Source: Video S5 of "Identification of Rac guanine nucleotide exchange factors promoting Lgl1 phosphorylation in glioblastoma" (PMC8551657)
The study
The authors use CRISPR/Cas9 to knock out PREX1, a Rac guanine nucleotide exchange factor responsive to PI 3-kinase signalling, in glioblastoma cells isolated from patients, and compare knockout with parental cells in Lgl1 phosphorylation, shape, movement and differentiation state.

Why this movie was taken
It shows the parental, unedited PriGO8A cells (PTEN-null, grown as a monolayer on laminin in neural stem cell medium), as the comparison for a matching movie of a PREX1 knockout clone. Cells were transduced with lentivirus for eGFP-tagged Lifeact, which labels filamentous actin (green); brightness differs between cells. Single panel, live fluorescence imaging, with no labels, clock or scale bar in the frames supplied. The methods give 10-min intervals for 90 min for the phase-contrast movies; the interval and duration of this Lifeact movie are not clearly stated.

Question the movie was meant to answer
What do the actin-containing structures and outlines of parental PriGO8A cells look like, and how do they change over time?

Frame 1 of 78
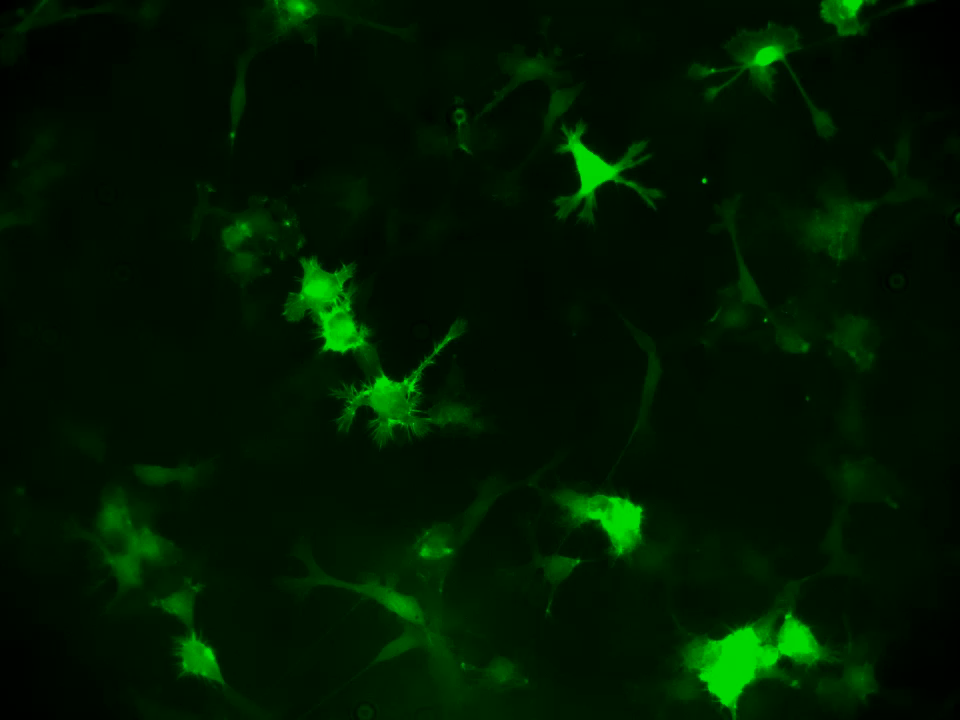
These are patient-derived glioblastoma cells spread on laminin, and Lifeact-eGFP reports where each has assembled filamentous actin. In motile cells generally, Rac drives Arp2/3-dependent branched actin that pushes out lamellipodia, while bundled filaments form filopodia and Rho-driven myosin contraction retracts the rear. Without PTEN, PIP3 should stay high and, with Gβγ, favour PREX1 activation of Rac; these parental cells keep PREX1, so they set the baseline for the knockout.

At the start the population holds several actin architectures at once. Some cells are compact and ringed with actin-rich spikes, probably filopodia or retraction fibres; one of these, in a short chain of touching cells, also extends a long process studded with fine side spikes and bears fan-like tufts of spikes around its body. Another cell has a compact body with several arms ending in splayed, frayed tips, and a cell near the upper edge combines a broad ruffled sheet with thin processes ending in small swellings. Others are slender and bipolar or forked, like migrating glial progenitors. Brightness between cells mostly reflects transduction level and cell thickness, so actin is best compared within a cell. One frame cannot tell which protrusions are advancing and which are being withdrawn.

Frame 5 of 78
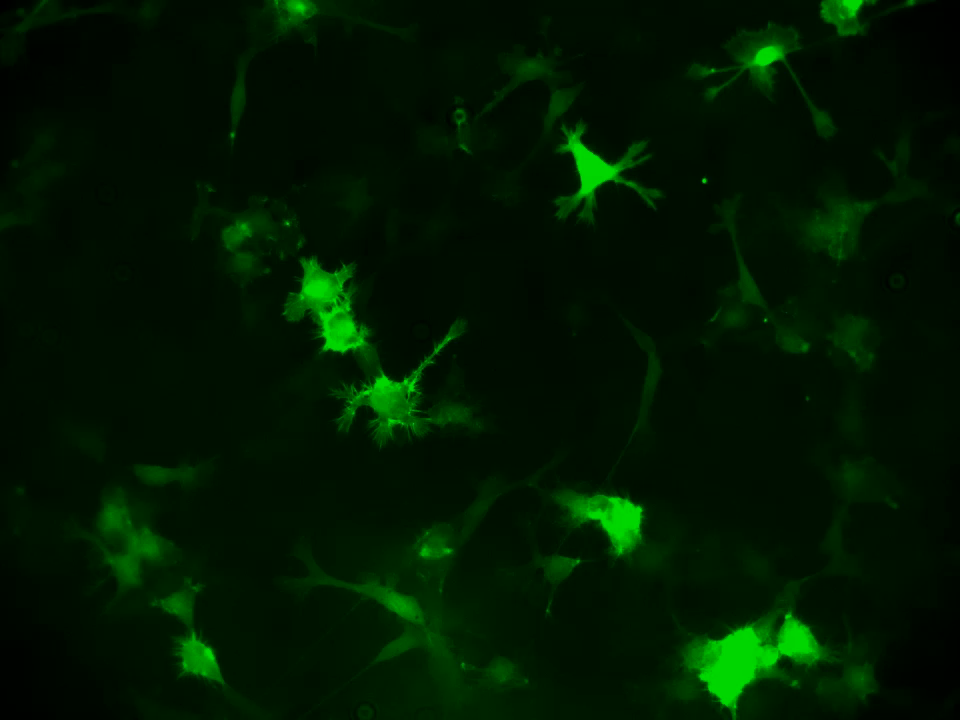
The cells' actin architecture did not visibly change over this interval. The spiky cell in the chain keeps the same side spikes along its long process and the same fans around its body, the multi-armed cell keeps its splayed tips, and the broad sheet of the cell near the upper edge holds its outline.

That need not mean the actin is static. In other motile cells, filaments in lamellipodia turn over within seconds to a few minutes, and balanced assembly and disassembly can leave an outline unchanged. But filopodia and ruffles usually shift within minutes, so spikes this closely matched across the whole population more likely mean that very little real time has passed, or that one exposure is repeated over several movie frames. The interval therefore says nothing yet about Rac-driven protrusion, and the spikes still cannot be sorted into advancing filopodia and retraction fibres.

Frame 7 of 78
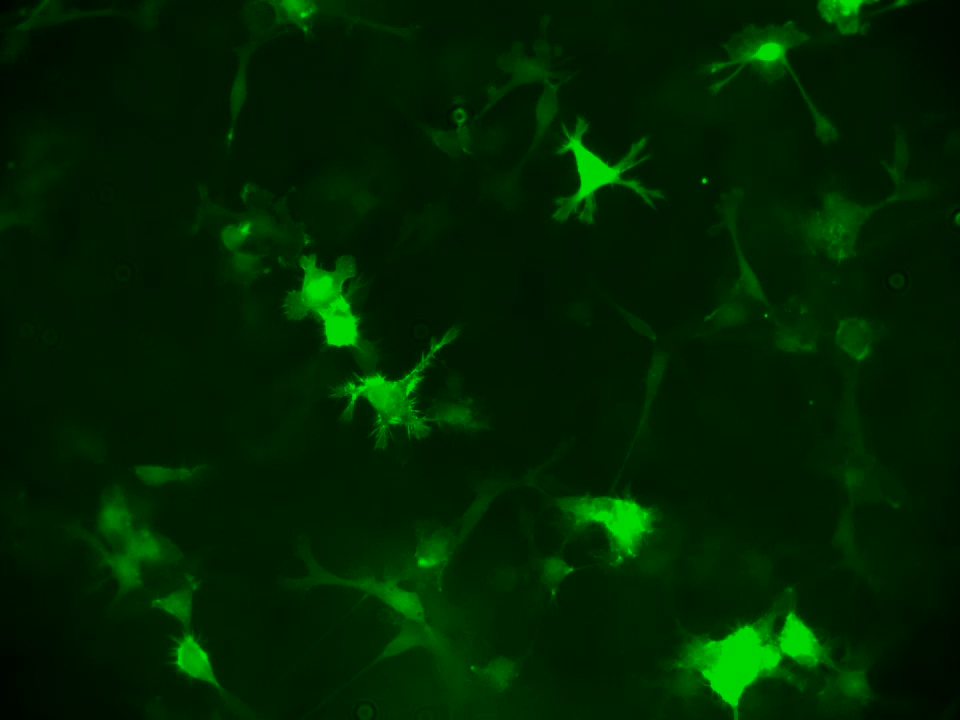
The cells are now remodelling their actin within single protrusions, so the earlier stillness was sampling, not a resting cytoskeleton. The uppermost cell of the chain has exchanged one spiky corner for a smooth, rounded lobe, as expected if Arp2/3-branched networks, probably Rac-driven, fill in between bundled spikes; its outer fan keeps a finely toothed edge and another arm stays frayed. Its partner has drawn into a more compact, brighter body, which fits contraction and thickening more safely than new filament assembly. The cell with the long spiky process has a more angular body but keeps its side spikes and fans, so focus alone does not explain its neighbour's smoothing.

Elsewhere, the bright cell below pushes a ragged margin outward, while the sheet-bearing cell pulls in a thin side process. What looked like one bent slender cell now resolves into two tapered bodies meeting end to end, probably neighbours sliding apart. The multi-armed cell barely changes, so protrusive activity differs between cells of the same genotype.

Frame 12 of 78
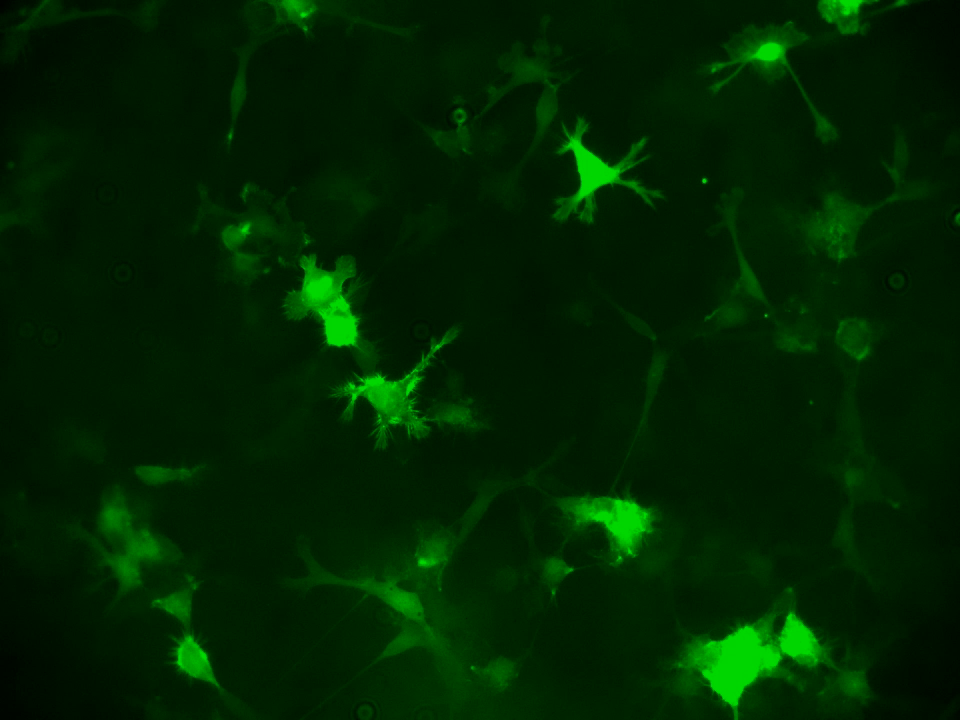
The cells show no visible change in actin or outline. Even the fine side spikes on the long process and the ragged margin of the bright lower cell, which had moved by the previous note, stay matched across the whole population. Protrusions that were remodelling are unlikely to stop together in every cell, so this is most likely one exposure held over several movie frames rather than a synchronized pause in Rac signalling. The stillness therefore cannot be used to estimate filament turnover or protrusion lifetime, and the remodelling already seen probably took place across a single sampling gap, its intermediate steps unrecorded.

The held view shows mixed actin within one protrusion. The outer lobe of the uppermost chain cell is a fan with a finely toothed edge, so short actin bundles probably persist within a lamellipodium-like sheet rather than being simply replaced by branched networks.

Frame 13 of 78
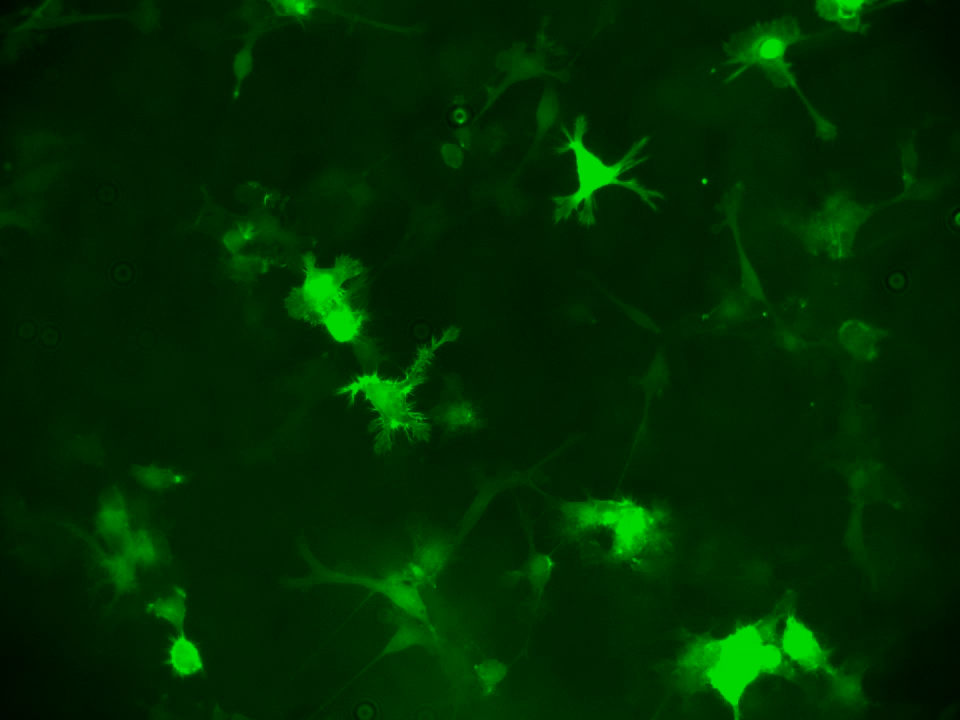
The cells are remodelling protrusions again across the population, and such a jump between adjacent frames supports the view that exposures are held over several frames. Retraction is now clear in several cells. The slender cell near the upper left edge has drawn its tapered end in and its body has shifted the same way, toward its bright neighbour. The bright cell at the lower left has lost its tail and rounded up, probably through Rho-driven myosin contraction and loosened laminin adhesion.

The two tapered bodies have parted: the lower has shortened into a broader body with a side lobe, keeping its long thin tail. This supports separation, though by retraction as much as sliding.

The spiky cell keeps its long process but merges two arms into one and broadens its lower fans, suggesting branched actin spreading between bundles. The uppermost chain cell does the reverse, one smooth lobe turning frayed, so the two forms appear interchangeable. The multi-armed cell still barely moves.

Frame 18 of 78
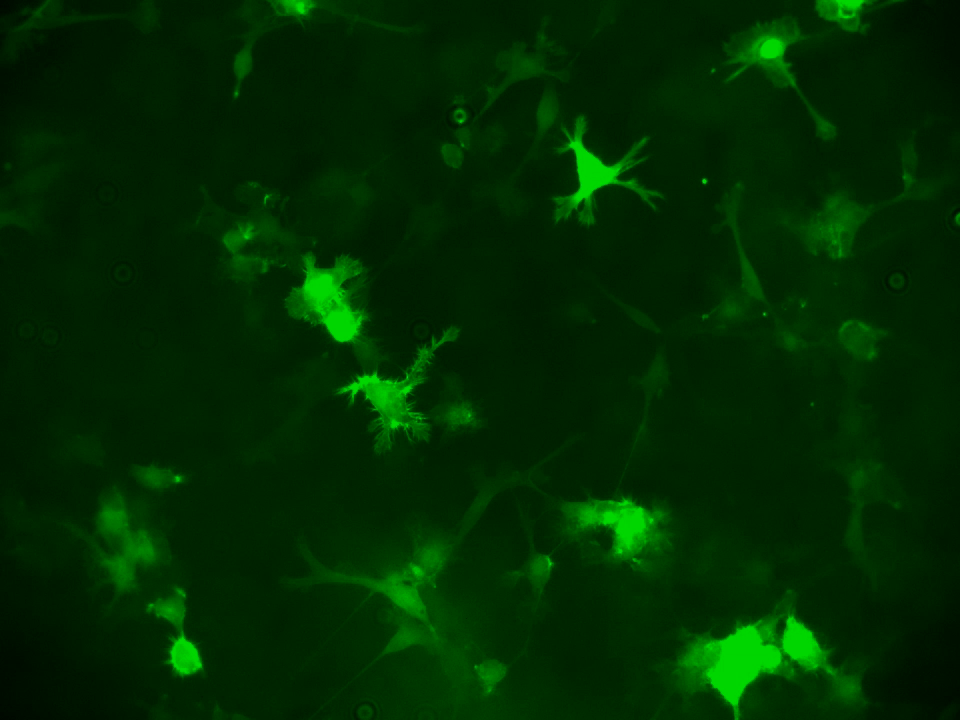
The cells show no visible actin remodelling over this interval: the toothed fans of the spiky cell, the frayed lobe of the uppermost chain cell and the ragged margins of the bright lower cells all stay matched. Such uniform stillness again fits one held exposure. Changes have appeared only by frame 7 and at frame 13, so each exposure probably fills about six movie frames, giving roughly 13 real time points in all. Protrusion and retraction should therefore be judged between those points, and filopodial or ruffle dynamics faster than the sampling gap go unrecorded.

The held view does qualify the retraction noted earlier. The rounded cell at the lower left still carries short spikes around its body and appears joined to its upper neighbour by a narrow neck. It has probably contracted without fully letting go of laminin, and some of those spikes may be retraction fibres left at remaining adhesions rather than new filopodia.

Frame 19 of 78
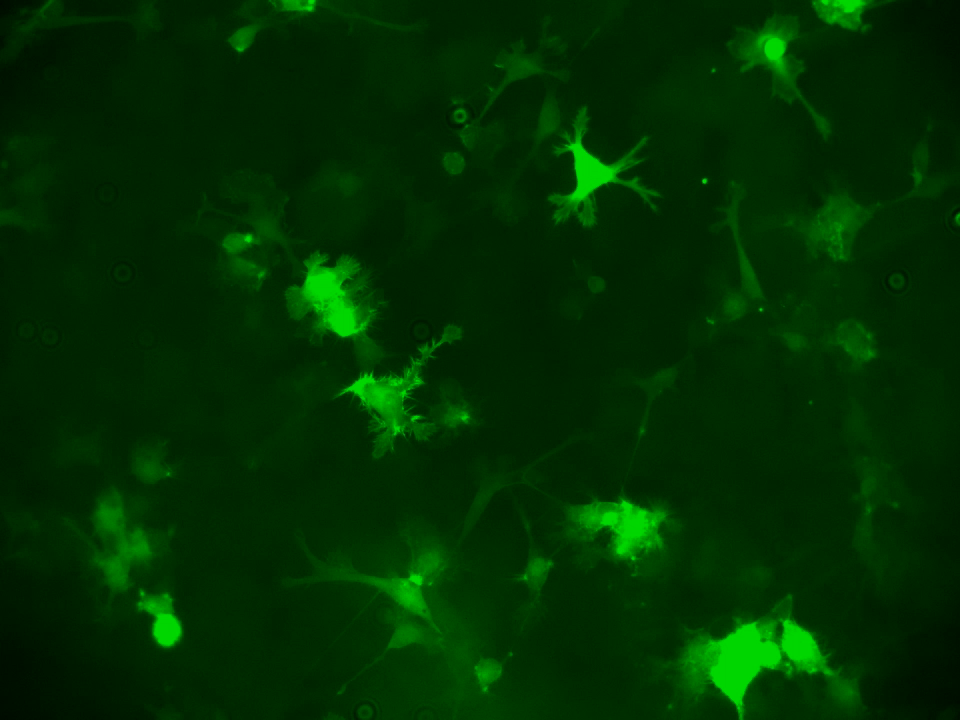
The cells advance by pulling their bodies toward one end while actin remodels at their tips. The rounded cell at the lower left has moved up its narrow neck by more than its own diameter to meet the spiky piece above, losing its short spikes. That piece may therefore be the cell's own leading end rather than the neighbour I took it for. Of the two parted tapered cells, the upper appears to have done the same further on: its body has left the meeting point and now lies, rounded and ringed with actin, near where its leading process ended, with a small fan ahead. Myosin contraction drawing the body forward would fit both, as in the jump-like migration of neurons and glial progenitors. The slender cell near the upper left edge also withdraws its tail as its body moves toward its bright neighbour.

The spiky cell gathers its side arm into one tapered point, while the flared tip of its long process broadens into a squarer paddle, suggesting local branched actin assembly. The compact chain cell begins to put out fringes of spikes. The multi-armed cell, nearly still until now, lengthens its upper arm tip into a toothed fan without shifting its body, so protrusion need not produce movement. The jump fits the six-frame hold.

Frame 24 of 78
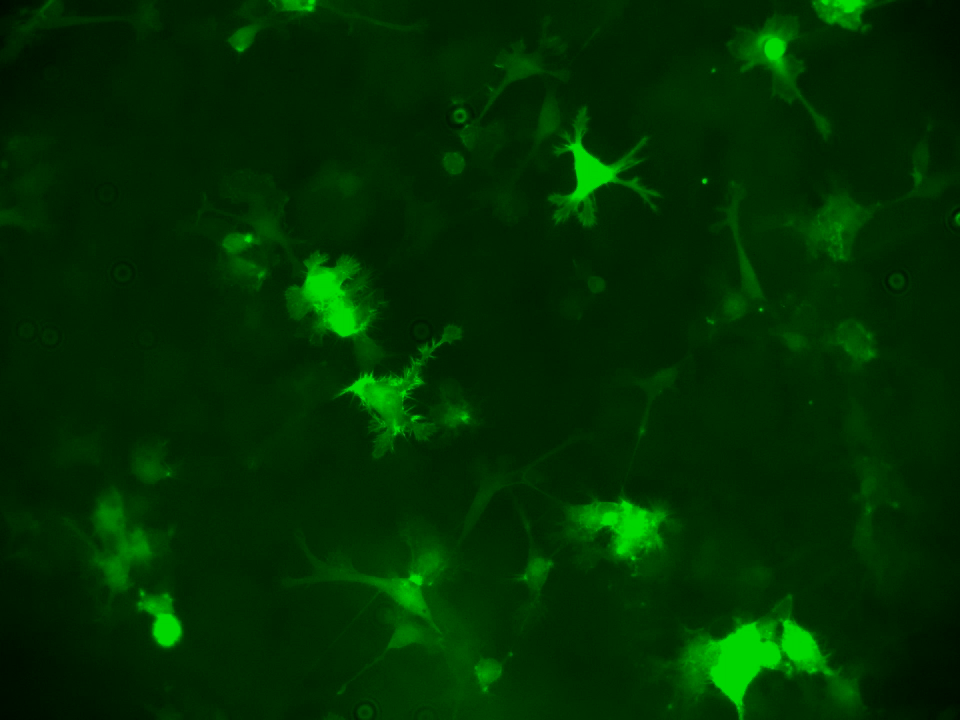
The cells show no visible remodelling of actin or outline: the multi-armed cell's toothed fan, the paddle tip on the long process and the rounded lower-left cell pressed against its spiky piece all stay matched. This fits the same held exposure, so it does not show that protrusion or contraction has paused.

The held view does show how differently weakly labelled neighbours arrange their actin. The lower of the two separated tapered cells keeps a thread-thin tail with a small bright swelling, reaching to the bright cell below; the swelling may be a local actin accumulation or simply cytoplasm left in a thinning tail. Its former partner, now rounded, is outlined by an actin rim, as a contracted cortex would be. A broad cell beside a slender forked neighbour instead carries a mesh of bright ridges near its lower margin, probably ruffles or folded membrane. Ruffles would fit Rac activity, but Lifeact reports filaments, not Rac or PREX1 itself.

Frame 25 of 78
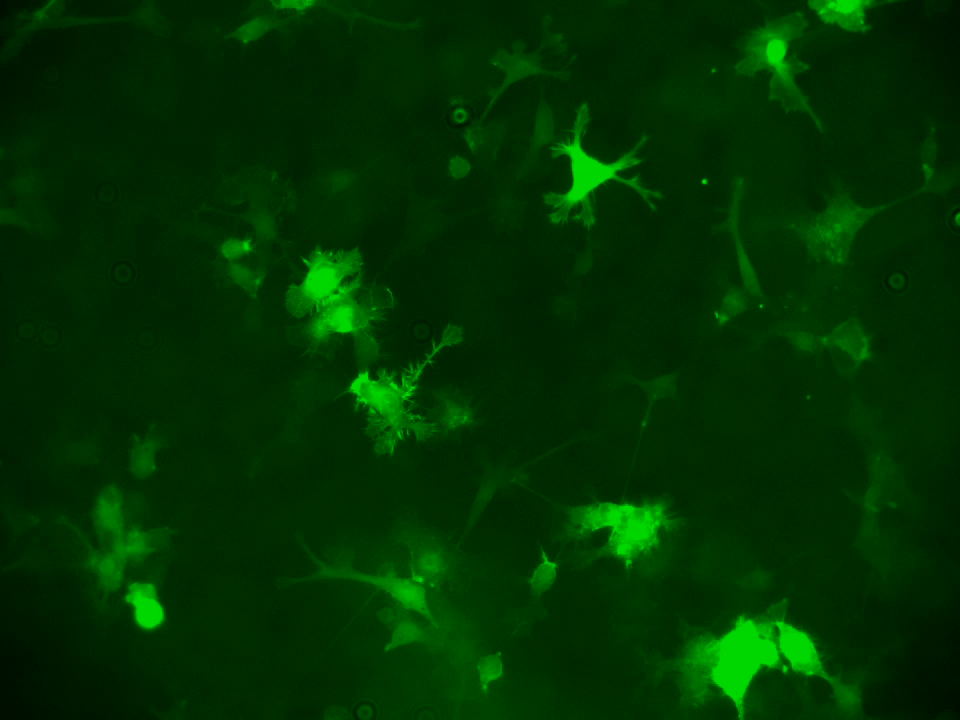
The cells again pair contraction with local spreading. The rounded lower-left cell shifts about another body diameter toward the dim cluster together with its spiky piece, which stays attached and broadens against the body. This supports one cell with a leading end, though two adhering cells could also travel together. The tapered cell that rounded becomes oblong again and moves on toward the multi-armed cell. A tapered cell beneath the large forked cell loses its long tail, leaving a stub with an actin-rich tip, as if a released tail had recoiled.

In the chain, the compact partner re-spreads into a thin veil fringed with spikes and a curved process, so its earlier rounding was reversible. Renewed Rac-Arp2/3 activity would fit, but Lifeact cannot show it. The spiky cell does the opposite at its tapered point, withdrawing into a blunt, bright corner and leaving a fine thread, probably a retraction fibre. Its long process thins near the body yet keeps its side spikes and paddle tip.

The small cell left of the ragged bright cell pulls in its long process and becomes a short spindle, its actin-rich tip still against the ragged cell's margin; the multi-armed cell changes only its arm tips. The jump again fits the six-frame hold.

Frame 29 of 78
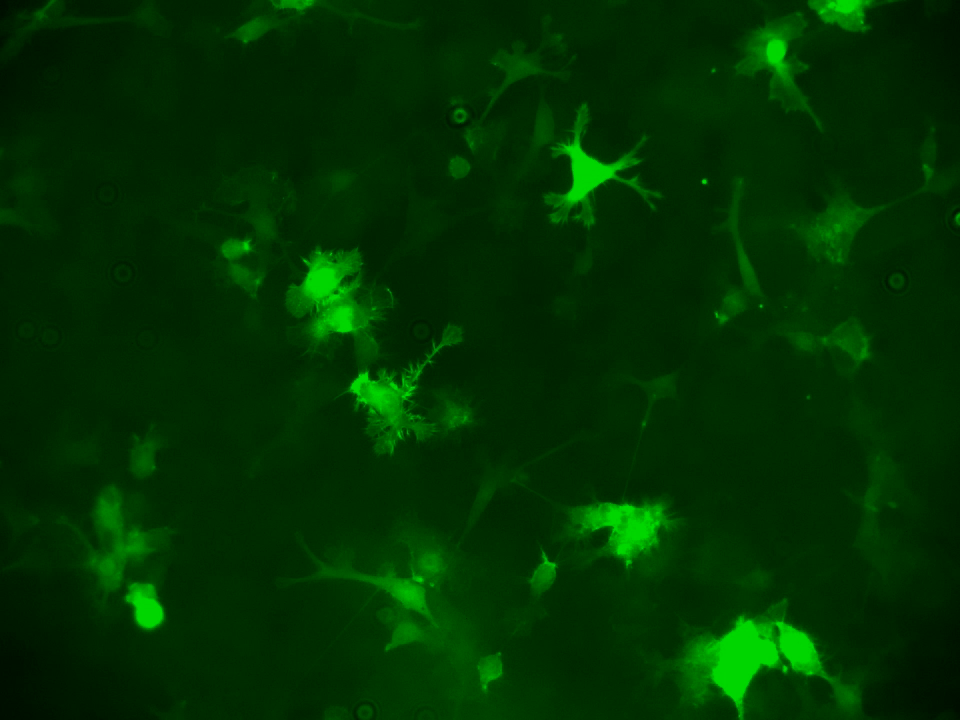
The cells show no visible actin remodelling or movement over this interval: the compact partner's veil and curved process, the spiky cell's blunt corner with its fine thread, and the rounded lower-left cell with its attached piece all stay matched. This is what the six-frame hold predicts, so it says nothing about whether the partner's re-spreading has finished or whether the thread will be withdrawn.

The held view does suggest why the multi-armed cell remodels without travelling. Its body has smooth edges that curve inward between the arms, while splayed, toothed actin is confined mostly to the arm ends, which point in several directions. In other adherent cells, inward-curved edges mark contractile tension between anchored points. Opposed arms gripping laminin could therefore balance one another and hold the body in place, though neither adhesions nor myosin are labelled here.

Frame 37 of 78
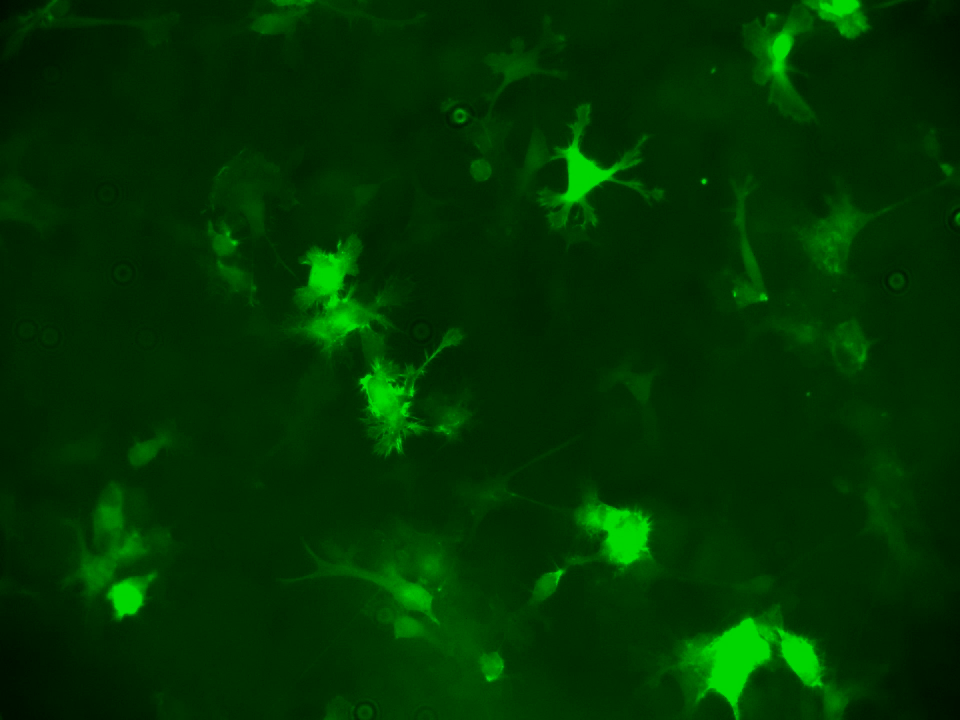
The cells both withdraw trailing structures and re-spread, over what the six-frame hold suggests are two sampling steps. The lower tapered cell loses its thread-thin tail in the first step, and the spiky cell loses the fine thread at its blunt corner by the end, as expected of a retraction fibre. The spiky cell's long process sheds most of its side spikes yet keeps its paddle tip, while its lower fans splay into radiating bundles, so spikes and tip seem to be maintained separately.

The lower-left body and its spiky piece first merge into one angular shape, then become a spike-ringed body with a tapered process. This favours one cell that can regain spikes after rounding, though its overall area does not grow.

The compact partner replaces its curved process with spiky, sheet-like margins, and the sheet-bearing cell broadens its lower process into a fan; Rac-driven branching would fit both. The ragged bright cell instead compacts, probably through myosin contraction, while the spindle, still touching its margin, is drawn out toward it. The multi-armed body still stays put while its tips remodel, consistent with balanced anchorage, and the travelling tapered cell spreads and comes to lie against its lower fan.

